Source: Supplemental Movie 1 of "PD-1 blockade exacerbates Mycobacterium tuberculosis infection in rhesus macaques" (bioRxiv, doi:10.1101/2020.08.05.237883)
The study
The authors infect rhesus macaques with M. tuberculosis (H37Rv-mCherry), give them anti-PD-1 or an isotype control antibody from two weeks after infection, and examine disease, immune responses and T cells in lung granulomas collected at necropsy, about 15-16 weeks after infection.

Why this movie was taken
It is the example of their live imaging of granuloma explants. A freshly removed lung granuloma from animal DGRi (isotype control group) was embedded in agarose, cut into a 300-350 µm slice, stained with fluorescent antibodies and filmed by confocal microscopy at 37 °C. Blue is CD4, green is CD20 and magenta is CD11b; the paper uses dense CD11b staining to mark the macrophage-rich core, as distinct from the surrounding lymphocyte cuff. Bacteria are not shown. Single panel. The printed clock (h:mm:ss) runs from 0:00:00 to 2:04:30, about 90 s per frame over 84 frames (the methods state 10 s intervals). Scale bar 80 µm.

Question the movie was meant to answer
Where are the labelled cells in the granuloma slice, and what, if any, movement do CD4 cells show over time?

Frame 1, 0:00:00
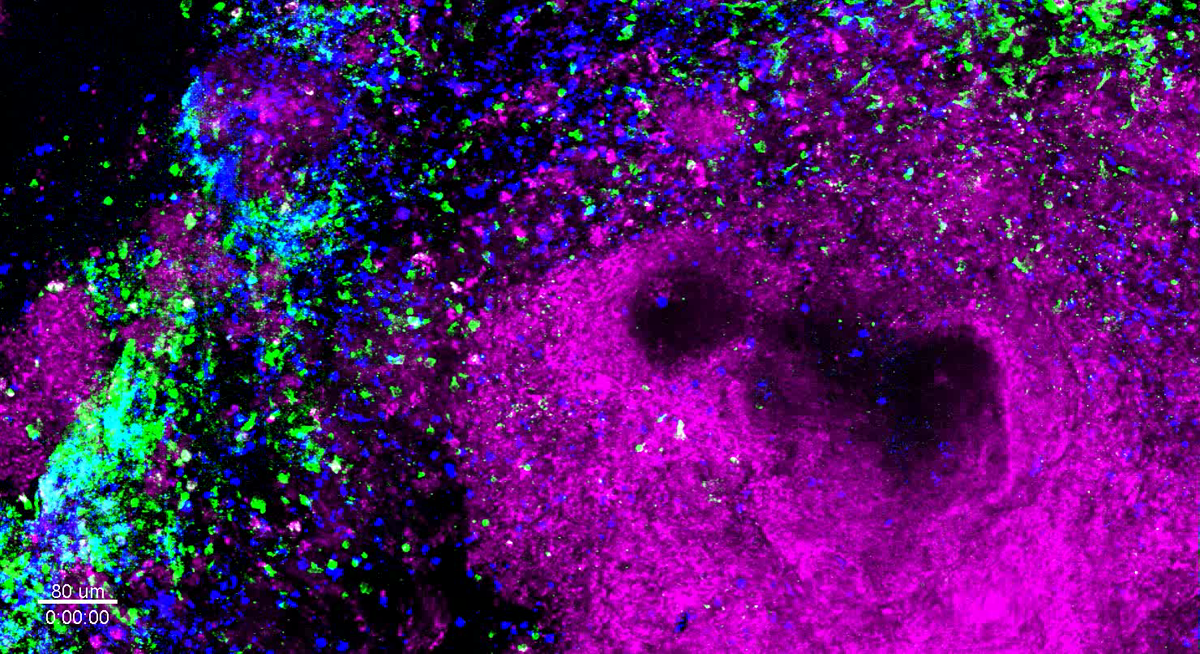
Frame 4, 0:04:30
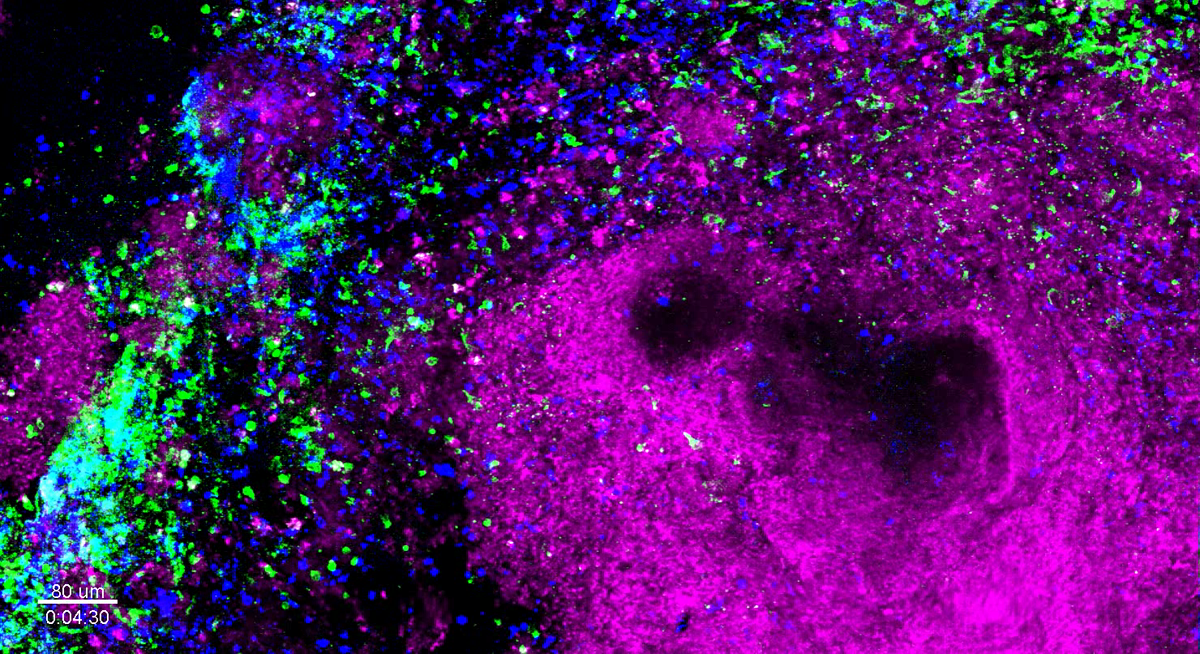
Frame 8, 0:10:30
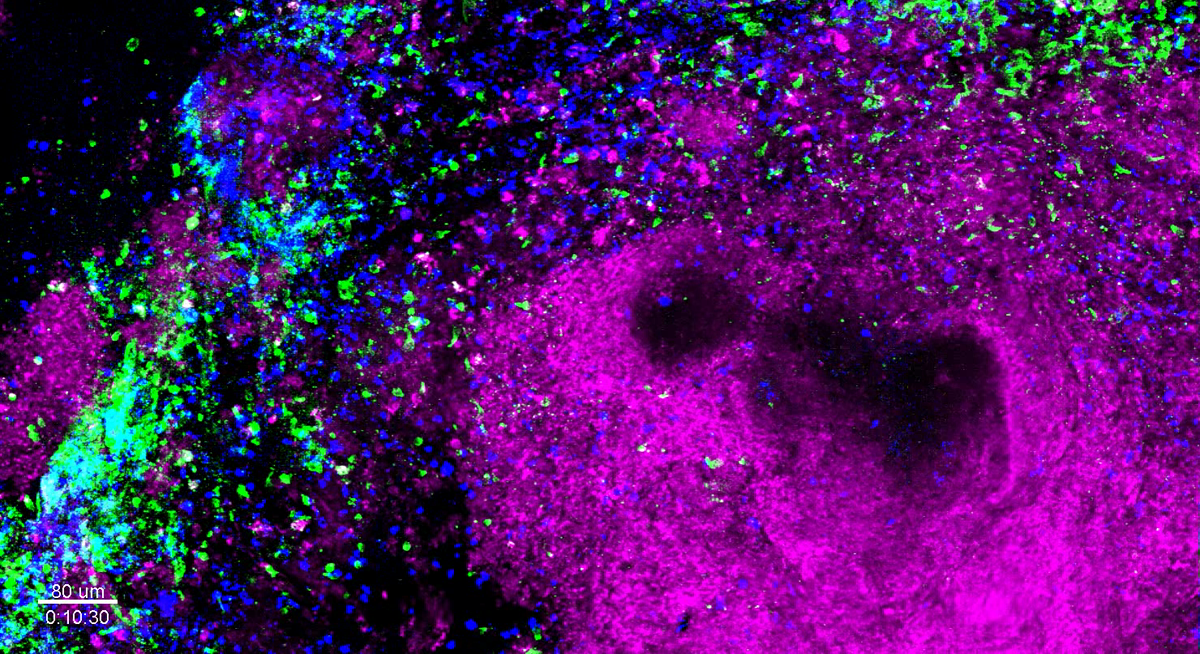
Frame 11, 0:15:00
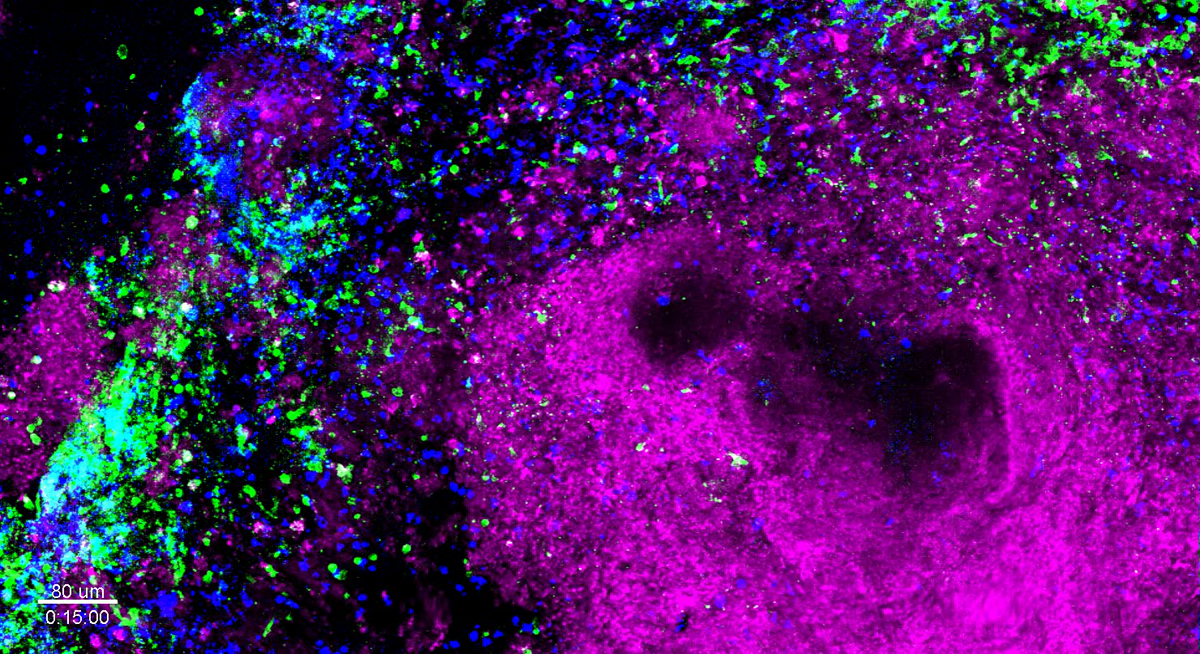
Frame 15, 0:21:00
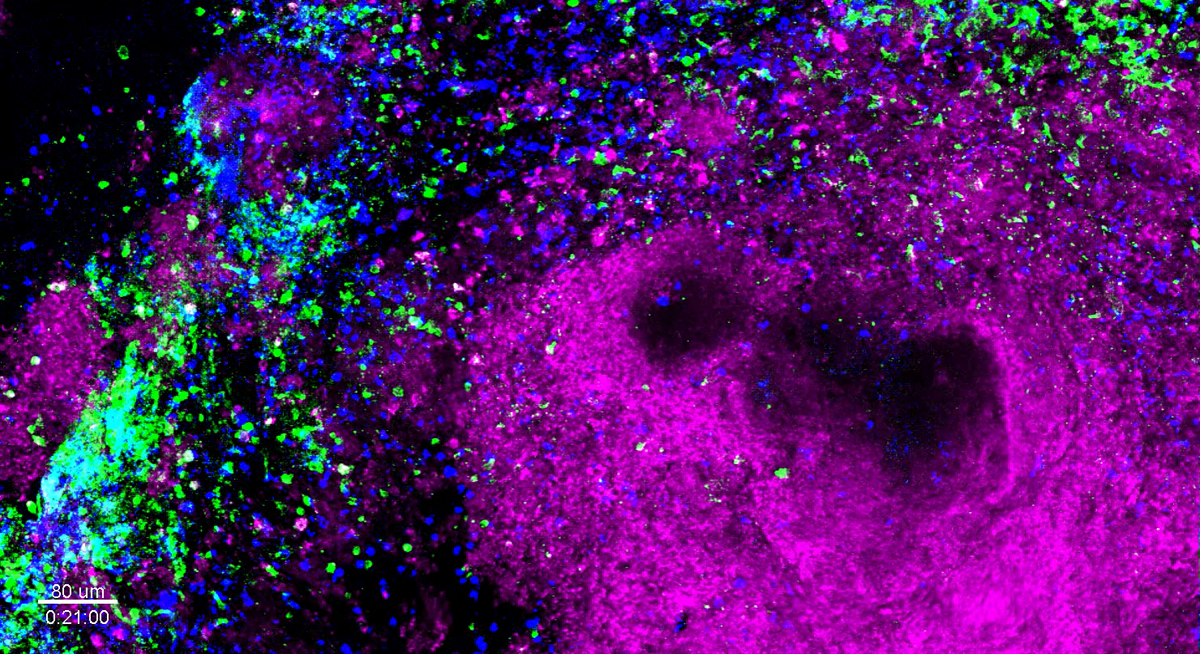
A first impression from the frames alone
Separate CD4 and CD20 cells build up outside the tissue edge for two hours. The space holds few labelled cells at first and many by the end (CD4 bodies roughly 10 to 25, CD20 bodies roughly 5 to 16). They lie farther out with time, while a CD11b-positive smudge and a large CD20 body in the same space keep their places, which argues against flow or stage drift. Lymphocytes may be crawling out of the explant, so the cut edge could act as an exit and drain the cuff. Passive loosening, settling into focus or slow antibody labelling remain possible.

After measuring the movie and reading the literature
Rounded lymphocytes collect beside a granuloma slice
In one movie of one tuberculosis granuloma slice, CD4 and CD20 cells roughly double in the empty notch beside the tissue within two hours; 12 of the 27 CD20 cells there at the end trace back to the tissue edge, but whether they crawled or came loose is untested.

The tests that would settle cause, namely fixed or motility-blocked slices and the original z-stacks, cannot be run on this file. There is one movie, one slice and one notch, and no control.

What is seen: the dark notch fills with lymphocytes. CD4 bodies rise from about 12 to 25 per frame and CD20 from 7.5 to 15, at all six settings for each marker, with flat cell brightness. More cells lie beyond 100 um. Four cuff boxes show no such rise, but the dim central voids do, so the notch is not unique. Image shift stays under 2 px.

Where CD20 cells come from: 12 of 27 present at the end trace to within 25 um of the edge, 3 to the frame border, 4 were there already and 8 first appear in mid-space. Contours 20-45 um out are crossed outward 12-14 times and inward once or twice; the reversed movie flips this. Edge entry dominates the budget in two of three linking settings; in the strictest, mid-space appearance is larger, +9 against +6. For CD4 the origin is uncertain: 15 of 46 trace to the edge and 23 of 46 begin mid-space, and the budget favours mid-space in all three settings. CD4 crossings are outward at 20-60 um but balanced at 10 um.

What drives it is untested. Net outward flux exceeds an undirected random-walk null for both markers; tracks from upper and lower margins converge; CD20 motion persists. Against crawling, notch cells are round while cuff cells are elongated, CD4 diffusivity matches an inert 8-um sphere, neighbours partly co-move and all share a slight leftward drift. A hollow CD20 body moved 83 um in the first 12 frames and then stopped, so the first reader's fixed-landmark argument fails if it meant that body. I hold crawling and passive release equally likely. Cuff drainage is not shown.

The preprint does not discuss this in the passages read. Supplemental Figure 5b, apparently the same slice rotated, plots tracks in the notch; Figure 6 gives motility percentages without saying how margin tracks were handled. The nearest paper opened, PMC4600956, reports round, often damaged T cells at the cut surface and discards the top 15 um. What is left as new is a modest one: the count and outward tracks beside one granuloma slice. Its use is as a caution for explant motility scores.

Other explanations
(1) Passive release with rolling or weak local currents into the notch: about 45%. For: round cells, CD4 diffusivity near the inert-sphere value, co-moving neighbours, common leftward drift, the carried hollow body. Against: opposite vertical headings from the two sides and persistent CD20 motion; a low spot in the dish could still produce the convergence. Pure Brownian spreading alone is rejected by the null.
(2) Entry from another focal plane: main source for CD20 about 15%, for CD4 about 40%. For: 23 of 46 final CD4 and 8 of 27 final CD20 tracks begin in mid-space; CD4 mid-born tracks brighten from 49 to 98 in four frames (n=28); under strict linking even CD20 gains 9 mid-space; voids also fill. Against: broken tracks look the same; mid-born CD20 are bright at first detection (141, but n=5). The z-stack is needed.
(3) Whole-field drift or one bulk stream for two hours: under 5% (shift at most 1.8 px, one CD4 cell moves 1 um in 2 h, headings differ by side).
(4) Slow labelling or display change: under 5%. Stained on ice for 2 h and washed three times; intensity flat.
(5) Chemical guidance out of the tissue: untested; nothing in the movie identifies a cue.

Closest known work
Nearest opened: PMC4600956 (opened). Same: antibody-stained resident T cells in unfixed 350-um vibratome slices, filmed by confocal; it reports that many cells near the cut surface are round and stationary and often damaged, and discards the top 15 um. Differs: human tumour, CD8, 20-30 min films; the passages read do not report cells collecting beyond the edge. Left as new: only the count and outward tracks of CD4 and CD20 cells beside one macaque granuloma slice over two hours.
PMC12619209 (opened): T cells in human lung slices over days; no edge exit in passages found. PMC4703868 (opened): T-cell egress in mice; discusses CCR7-dependent exit from skin and lung, not a cut edge. PMC12284374 (opened): human lymph-node slices; no exit count in passages found. PMC3715492 and PMC5509153 (not opened, listing): dendritic cells migrating out of skin and gingival explants. Ten searches found no paper reporting this exact event; that is weak evidence of absence because the search reads titles and abstracts only.

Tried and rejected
Early CD4 tracking fragmented (69 of 115 tracks began mid-space) and looser linking did not cure it (73 mid-space births), so the CD4 budget does not support edge entry. CD4 crossings at 10 um are balanced (27/26), either from crowded-edge linking errors or because there is no net exit there. The static-CD20-body argument against flow was rejected for the hollow body. Cuff drainage was not supported. CD4 motion as proof of crawling was rejected by the inert-sphere calculation. Undirected spreading down the density gradient was rejected as a full explanation, though that null uses only frame-1 cells and ignores depth. Fixed, cooled or inhibited slices, z-stacks and a second movie were unavailable.

